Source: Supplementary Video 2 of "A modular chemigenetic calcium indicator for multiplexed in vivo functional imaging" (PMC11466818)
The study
The authors build WHaloCaMP, a calcium indicator made of a protein that binds a synthetic dye, and test it in cultured neurons, brain slices, flies, mice and zebrafish larvae.

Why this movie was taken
It is part of the multiplexed imaging tests. A live zebrafish larva, 5 days post fertilization and not paralysed, is filmed in a single light-sheet plane covering brain (including hindbrain and optic tectum) and skeletal muscle. Panels, left to right: WHaloCaMP1a with near-infrared dye JF669 (elavl3 promoter, neurons; brighter when calcium rises); jRGECO1a (acta1a promoter, skeletal muscle; brighter when calcium rises); iGlucoSnFR (actb2 promoter, whole body; brighter when glucose rises); overlay. The single channels are raw fluorescence in grey. In the overlay, WHaloCaMP1a appears magenta and iGlucoSnFR green; the jRGECO1a colour is not stated (possibly yellow). One image every 5 s; the printed clock appears to be min:s. No scale bar in the movie.

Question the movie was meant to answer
Can the three signals be followed separately in one animal, and how does each behave over time and in relation to the others?

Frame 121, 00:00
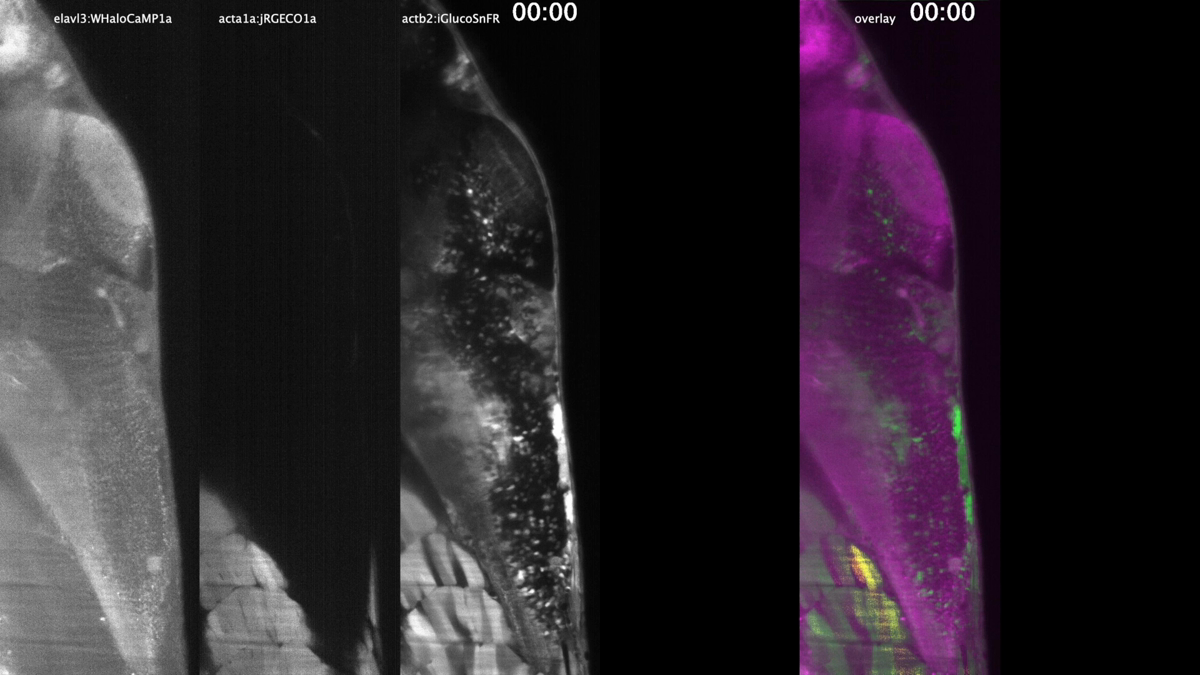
This larva carries a short physiological chain: brain and hindbrain neurons drive motor neurons, these excite skeletal muscle, and the sarcoplasmic reticulum releases the calcium that triggers contraction. Glucose taken up from blood or released from glycogen helps pay for both tissues' work. WHaloCaMP1a reports neuronal calcium, jRGECO1a muscle calcium and iGlucoSnFR glucose, so the experiment asks whether the three can be read separately and whether they change together. Because the fish is not paralysed, motor commands can end in real contractions.

At this first time point, the reporters already mark distinct tissues. Neurons give WHaloCaMP1a signal through the tectum, hindbrain and toward the spinal cord, in both fibre-rich neuropil and cell-body layers. Muscle fibres show jRGECO1a in segmental blocks divided by connective-tissue septa, while the brain is nearly dark. The iGlucoSnFR signal is patchy: scattered brain cells, patches at the skin and some muscle fibres are bright beside dark neighbours, which probably reflects uneven expression more than glucose differences. Faint WHaloCaMP1a-channel haze over muscle is probably background, since elavl3 is neuronal.

No tissue stands out as caught in a massive calcium discharge, but one raw frame cannot establish rest; brightness here combines indicator amount with calcium or glucose, so only changes from this baseline will reveal activity.

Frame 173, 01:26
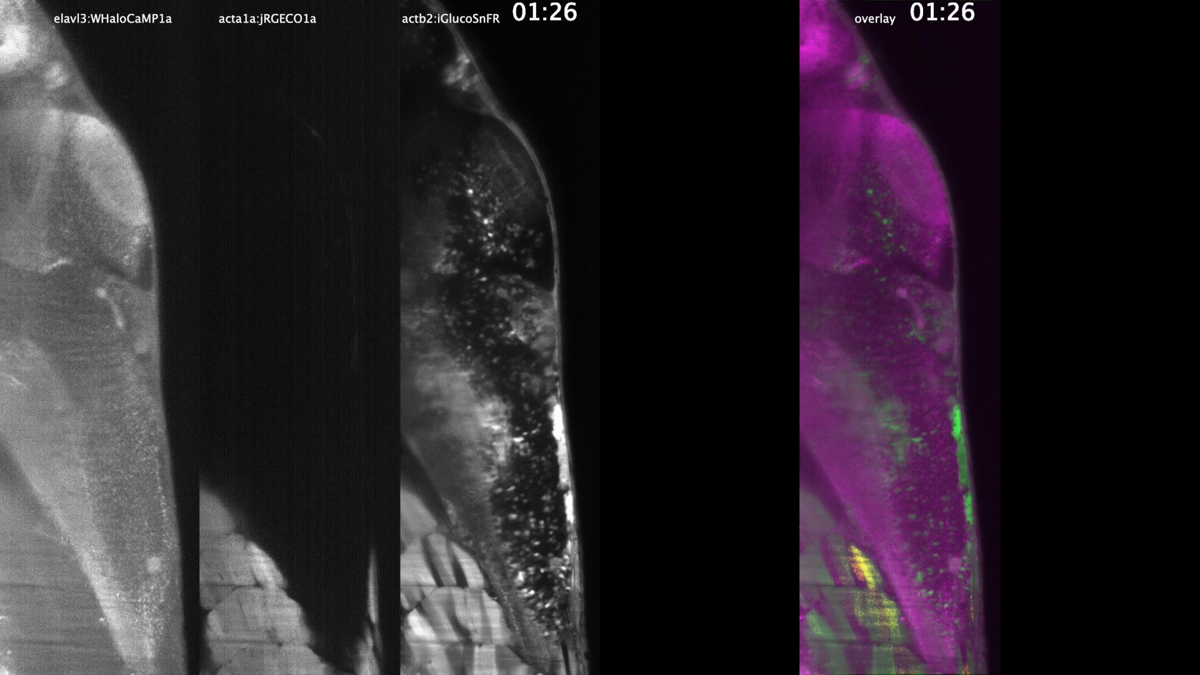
The larva stays quiet for most of these 86 seconds, then small local events appear in muscle and brain at the end. Through 01:21 jRGECO1a is flat in every muscle segment, and fibres and septa stay in register with the hindbrain. At 01:26 a thin strip of muscle close to the skin beside the caudal hindbrain brightens alone, by up to about 70% at its centre, while the large segments do not rise. Calcium was therefore probably released in a few fibres only, as if part of the motor neuron pool had fired without the rest.

Neurons also speak locally. At 01:26 WHaloCaMP1a rises about 11% in a compact spot at the front of the tectal neuropil, while iGlucoSnFR in the same spot does not change, so this is a real neuronal calcium event rather than movement. Spontaneous, spatially organised activity is known in the larval tectum (PMC6021757). The hindbrain shows no clear rise; a change of about 1% at 01:21 is too small to interpret.

The iGlucoSnFR pattern holds: the same brain cells, skin patches and muscle fibres stay bright. This fits uneven reporter expression, though stable glucose differences would look the same.

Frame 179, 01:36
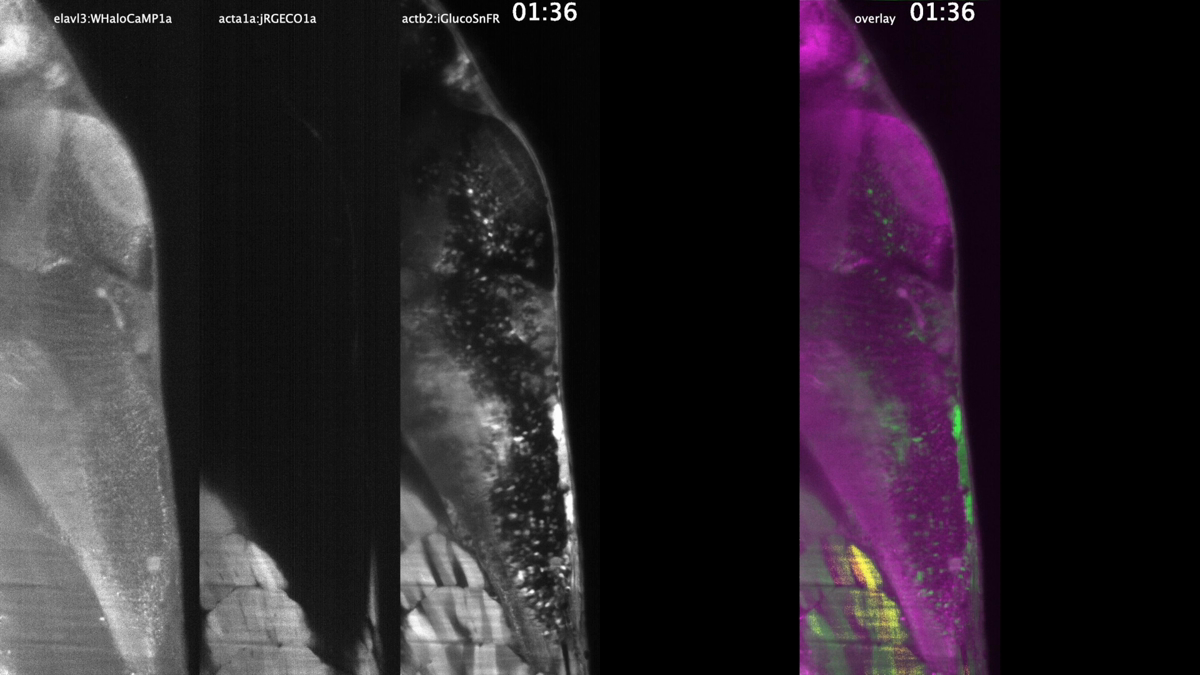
The larva makes its first broad motor effort. At 01:31 jRGECO1a rises about 28% across all neighbouring muscle segments. The muscle image is sharp and in place while the brain images of the same time point blur, so the channels were probably not exposed at the same instant, and the rise is calcium release rather than smear. Underneath, motor neuron acetylcholine probably depolarised the fibres and the sarcoplasmic reticulum released calcium.

Hindbrain neurons are raised with it: WHaloCaMP1a is about 6% higher in the hindbrain neuropil and the caudal hindbrain, but not in the forebrain. Blur alone should not brighten a broad, even neuropil, so neuronal calcium is the likelier reading. Which came first cannot be read when the channels are exposed apart.

By 01:36 the tissue is back in register. Muscle keeps about a quarter of its rise, which fits calcium being pumped back; jRGECO1a itself has a half-decay near 0.4 s in neurons (PMC4846379), so slow indicator release is a weaker explanation. At this moment a patch of tectal neuropil lights up by about 10%, with muscle already falling, a separate sensory or spontaneous event.

Muscle iGlucoSnFR ends about 1% higher, which a slightly shifted fibre pattern could also produce.

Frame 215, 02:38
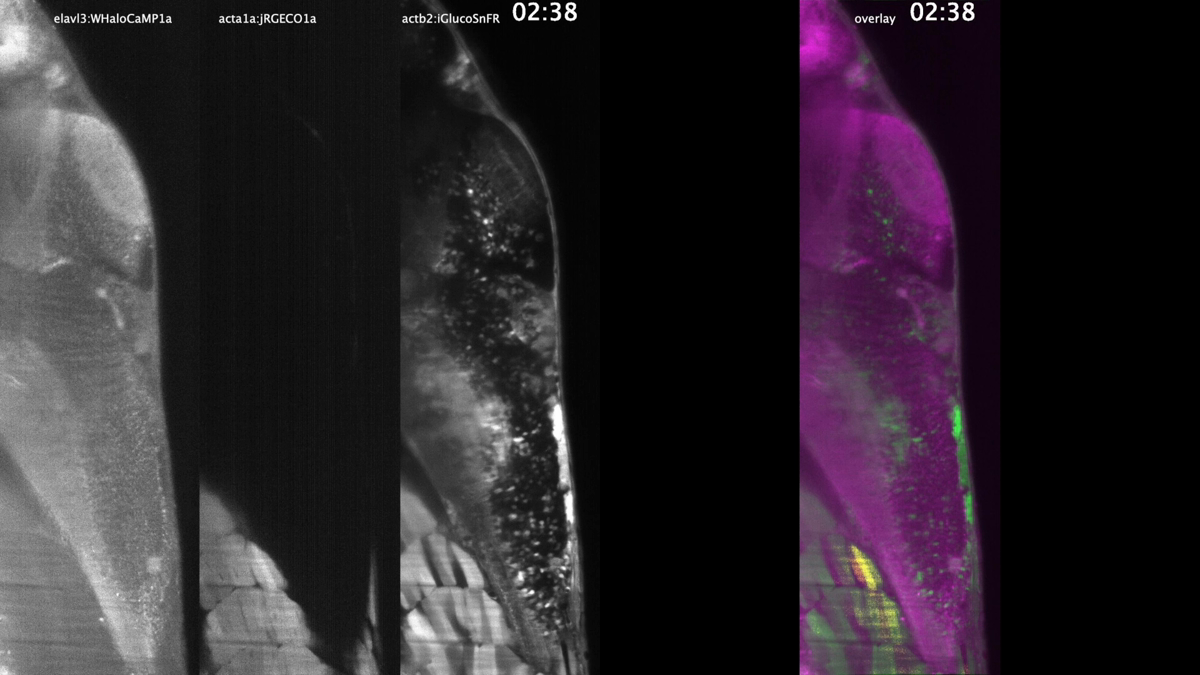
The larva settles back into quiet after its effort, and no second one appears in this minute. Muscle loses its remaining jRGECO1a excess steadily, from about 7% above rest at 01:36 to about 2% 15 s later and to baseline by about 02:05. This smooth tail is well above image flicker, so it supports a slow last phase of calcium clearance into the sarcoplasmic reticulum after a fast main fall. The segments stay in register with the brain, which argues against sustained contraction.

Hindbrain neurons return to baseline within about 10 s, so any motor command was brief. In the tectum only a weak, local neuropil brightening appears near 02:38, with muscle at rest, so tectal neurons are active without driving a visible movement.

iGlucoSnFR gives a longer test. The pattern in muscle, brain cells and skin is unchanged; muscle keeps a step of about 1.5% left by the effort, and brain signal creeps up by about 1% over the minute. The step does not fade, so a small lasting shift of fibres in the plane explains it at least as well as glucose. In muscle generally, phosphocreatine and glycogen buffer brief work, so a large change is not expected.

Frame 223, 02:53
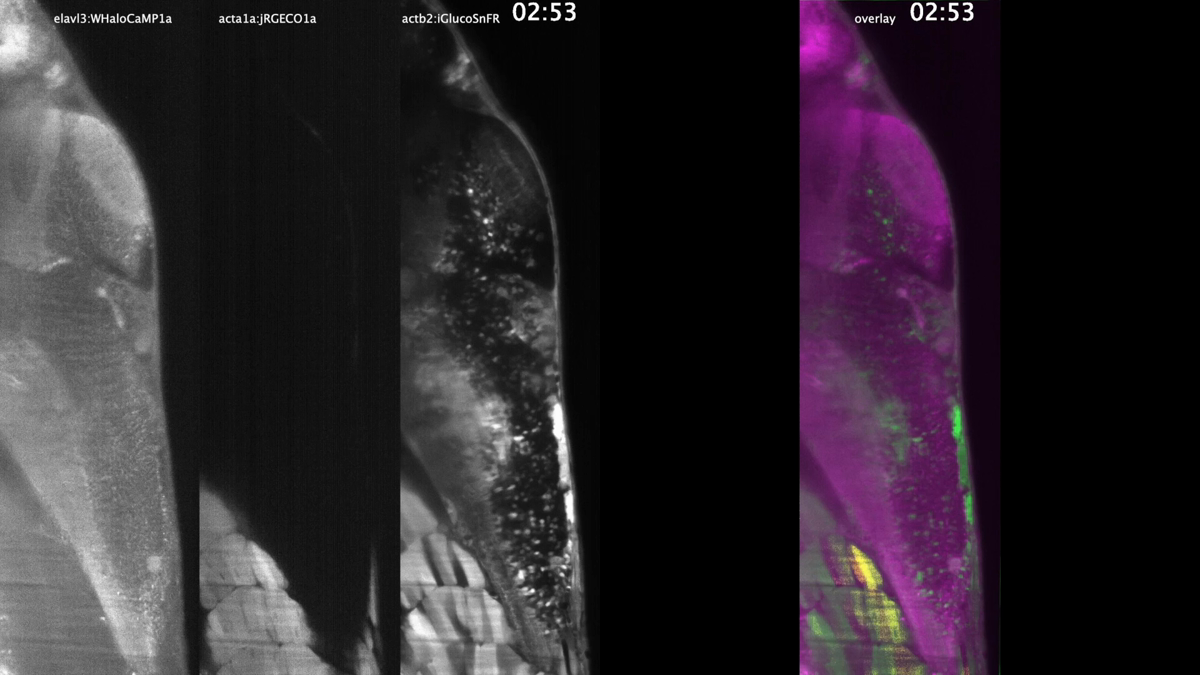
The larva makes a second, stronger or longer motor effort. At 02:43 jRGECO1a is up about 50% across every visible muscle segment, and more in the thin muscle strip near the skin beside the caudal hindbrain. No ear or eye lies between brain and skin here, and hindbrain cell bodies sit on the skin side of the neuropil, so the plane is probably close to sagittal and this strip dorsal muscle. Shared activation of so many fibres fits a common motor command. Muscle is still about 27% raised at 02:48, when the hindbrain is displaced and blurred, which suggests repeated or prolonged excitation. By 02:53 it is about 6% above rest, consistent with reuptake into the sarcoplasmic reticulum.

Neurons respond too. WHaloCaMP1a shows nothing at 02:43, rises about 8% in hindbrain neuropil at 02:48, and is still about 3% up in the caudal hindbrain at 02:53, when the tissue is sharp again. Muscle cannot precede its own motor command; at 02:43 the brain had not yet moved but muscle had, so the muscle image was probably taken later within the time point.

Muscle iGlucoSnFR settles about 2% higher with a shifted fibre pattern, so no glucose change can be claimed.

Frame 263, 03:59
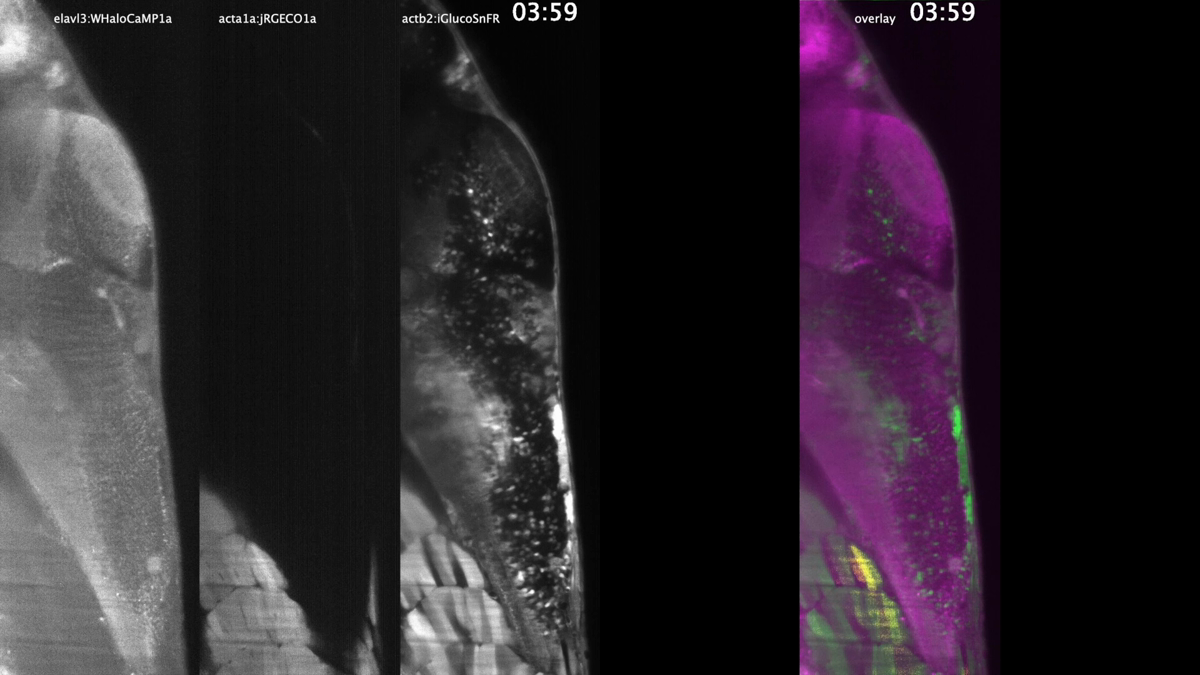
The larva returns to quiet after its second, stronger effort, and no third one is visible in this 66 s. Muscle segments and hindbrain stay in register, and jRGECO1a shows no new shared rise. The muscle signal falls smoothly from about 6% above rest at 02:53 to baseline within about 30 s, well beyond image flicker, which fits the last of the released calcium being pumped back into the sarcoplasmic reticulum. Even the longer activation therefore left no sustained calcium load in the fibres.

Hindbrain WHaloCaMP1a returns to its earlier level within about 10 s, so the motor-related activity was brief. The tectum stays active on its own: a patch of its neuropil brightens weakly at 03:13 and another more clearly at 03:44, by about 6 to 10%, each gone by the next image. With muscle silent, these are probably spontaneous or sensory events rather than motor commands.

iGlucoSnFR keeps its pattern in the same fibres, brain cells and skin for about a minute after the stronger effort, with only a slow upward creep in brain signal. Brief work either barely disturbs glucose because supply and internal fuel stores cover it, or changes it too little to separate from this drift and from small shifts of fibres.

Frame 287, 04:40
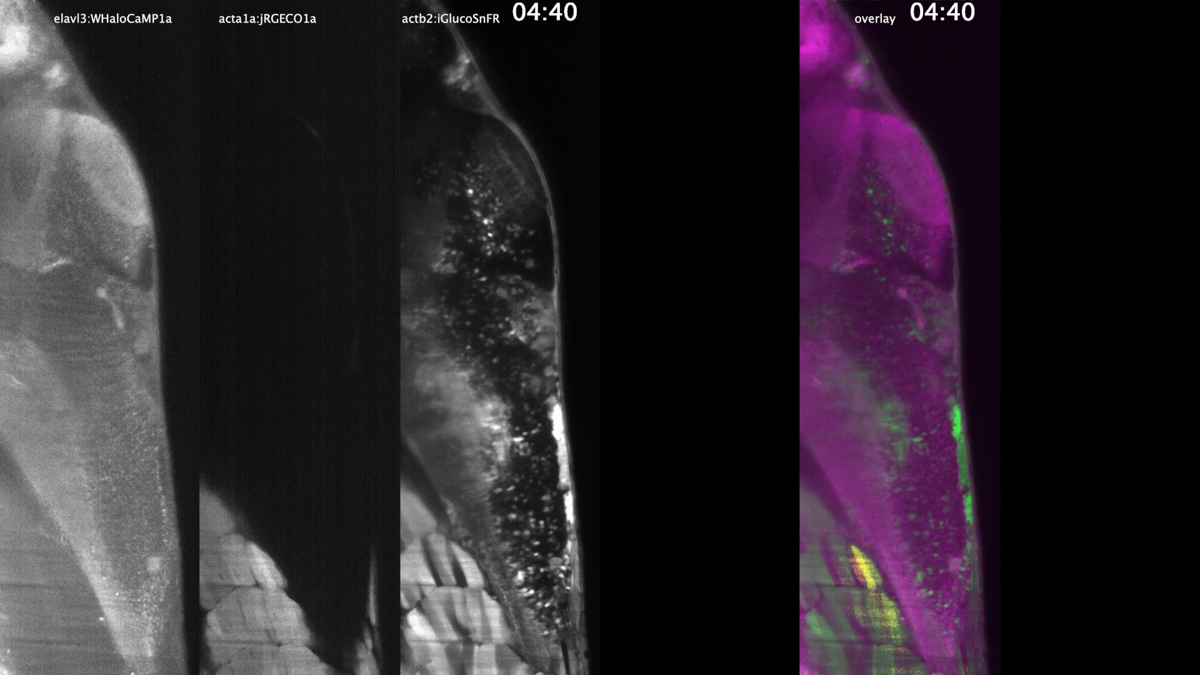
The larva makes a third motor effort soon after 03:59. By 04:04 jRGECO1a is up about 47% across every visible muscle segment, and also in the dorsal strip, with fibres and septa sharp, so this is calcium release rather than motion artefact. Dorsal muscle and the muscle below the hindbrain light up in one image; left and right cannot be compared in this near-sagittal plane, so alternating bends and co-contraction look the same. By 04:14 the signal is within a few percent of its earlier level, consistent with reuptake, and it stays there to 04:40.

Hindbrain neurons rise with the muscle. At 04:04 WHaloCaMP1a is about 6% higher in the caudal hindbrain and about 4% in the neuropil further forward, in sharp tissue, while iGlucoSnFR in the same neuropil changes by less than 1%, so movement does not explain it. The signal fades over about 10 s. This fits descending neurons and local motor circuits firing for the effort. At 04:09 and 04:14 a compact spot at the front of the tectal neuropil brightens by about 15%, after muscle has fallen, a separate local event.

iGlucoSnFR in muscle changes by only about 1% at the calcium peak and afterwards, again showing separation from jRGECO1a.

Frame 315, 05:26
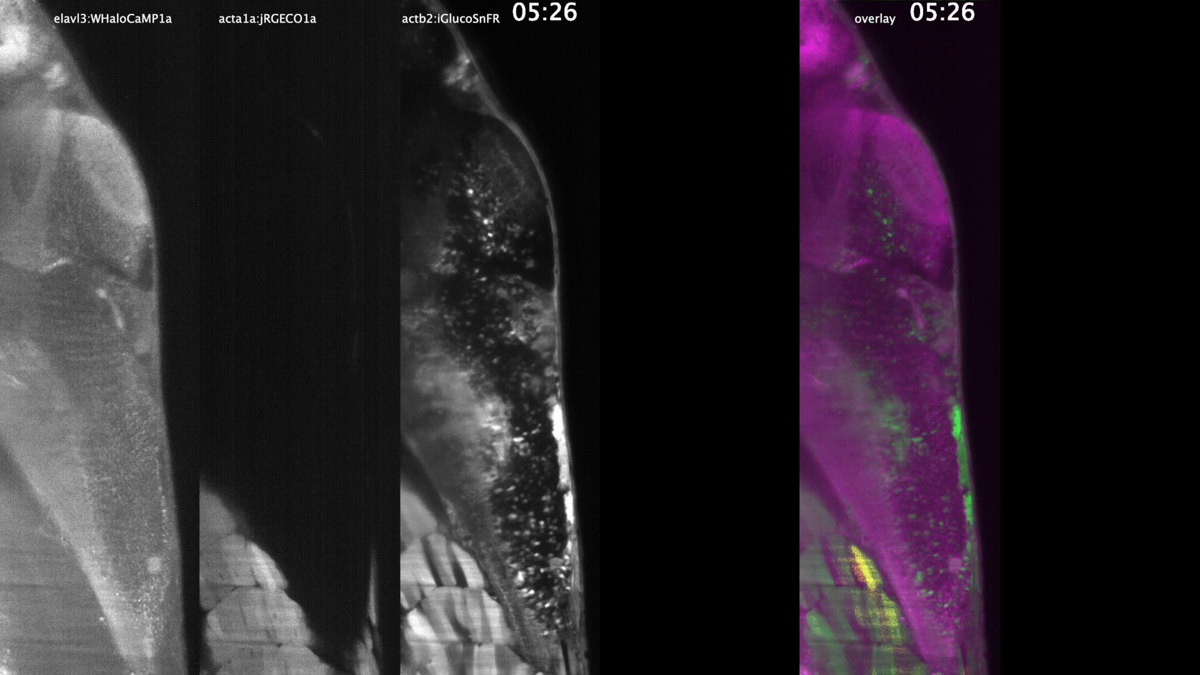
The larva makes a fourth motor effort right away. By 04:45 jRGECO1a is up about 80% in every visible muscle segment and more than doubled in the dorsal strip, the strongest muscle signal so far, so the sarcoplasmic reticulum released calcium broadly. By 04:50 only about 9% of excess is left and by 05:00 muscle is near rest, which fits fast reuptake and shows that the store had refilled since the third effort 41 s earlier. The rest of the interval is quiet, with segments in register to 05:26.

Hindbrain neurons rise as well: WHaloCaMP1a is barely up at 04:45 but about 5% up along the caudal hindbrain at 04:50, with the tissue sharp and essentially in place, so displacement cannot explain it. It fades by about 05:00. The brain was unmoved in the 04:45 image, so the effort probably began after that brain image and before the muscle one; the order of nerve and muscle stays unresolved.

The visible efforts began about 72, 82 and 41 s apart, which argues against a fixed rhythm. iGlucoSnFR keeps its pattern in muscle, brain cells and skin; muscle ends about 1% higher, too little to separate from a small shift of fibres.

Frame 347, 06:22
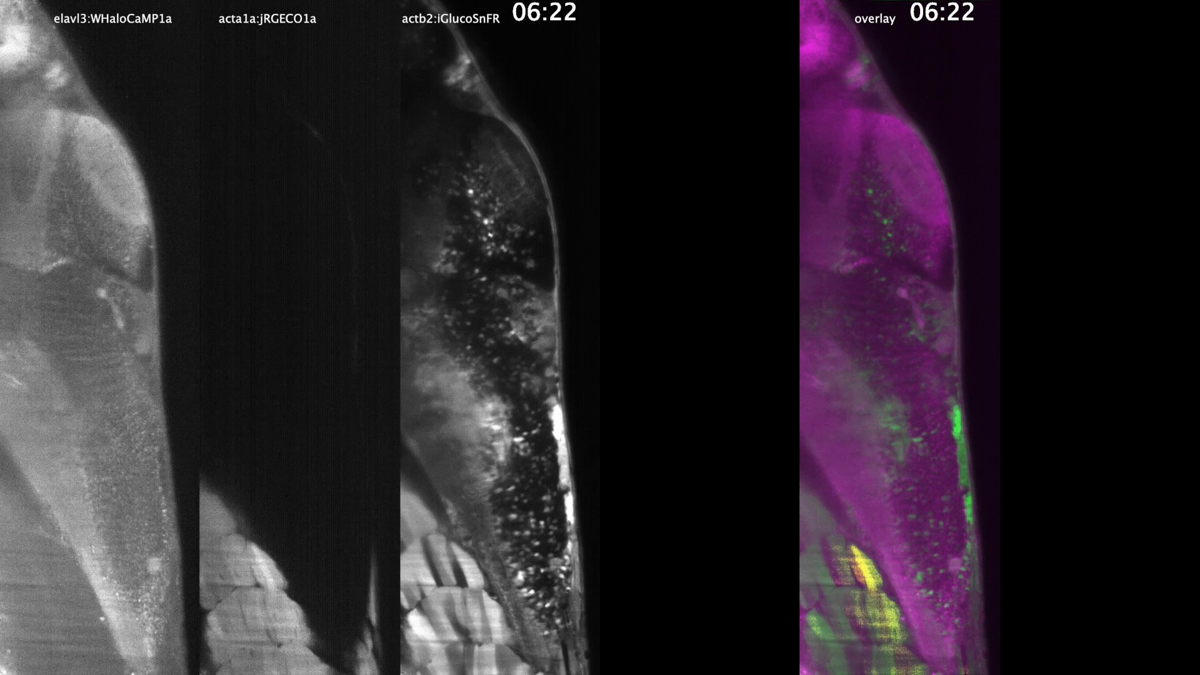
The larva makes two more motor efforts, its fifth and sixth. At 05:31 jRGECO1a is up about 63% in every visible segment while the hindbrain is displaced and blurred; by 05:36 the tissue is back and muscle is near rest. At 06:12 muscle is up about 35%, and the dorsal strip about 90%. At 06:17 the strip has fallen while the large segments are slightly higher, so different fibres peaked at different moments, as in a prolonged effort. By 06:22 muscle is within 6% of rest, consistent with reuptake into the sarcoplasmic reticulum. Strong responses 46 and 41 s after the previous ones show that the calcium store refills readily.

Hindbrain neurons rise with both. The 06:17 image is the cleaner case: in sharp tissue WHaloCaMP1a is about 10% up in the caudal hindbrain and about 6% in the neuropil ahead of it, with a smaller rise in the medial midbrain, while iGlucoSnFR in the neuropil is unchanged. This fits descending and local motor neurons being active during the effort.

Muscle iGlucoSnFR is about 1.5% higher after 06:12, with tissue back in place; this could be a small glucose rise, but slight changes in fibre position could mimic it.

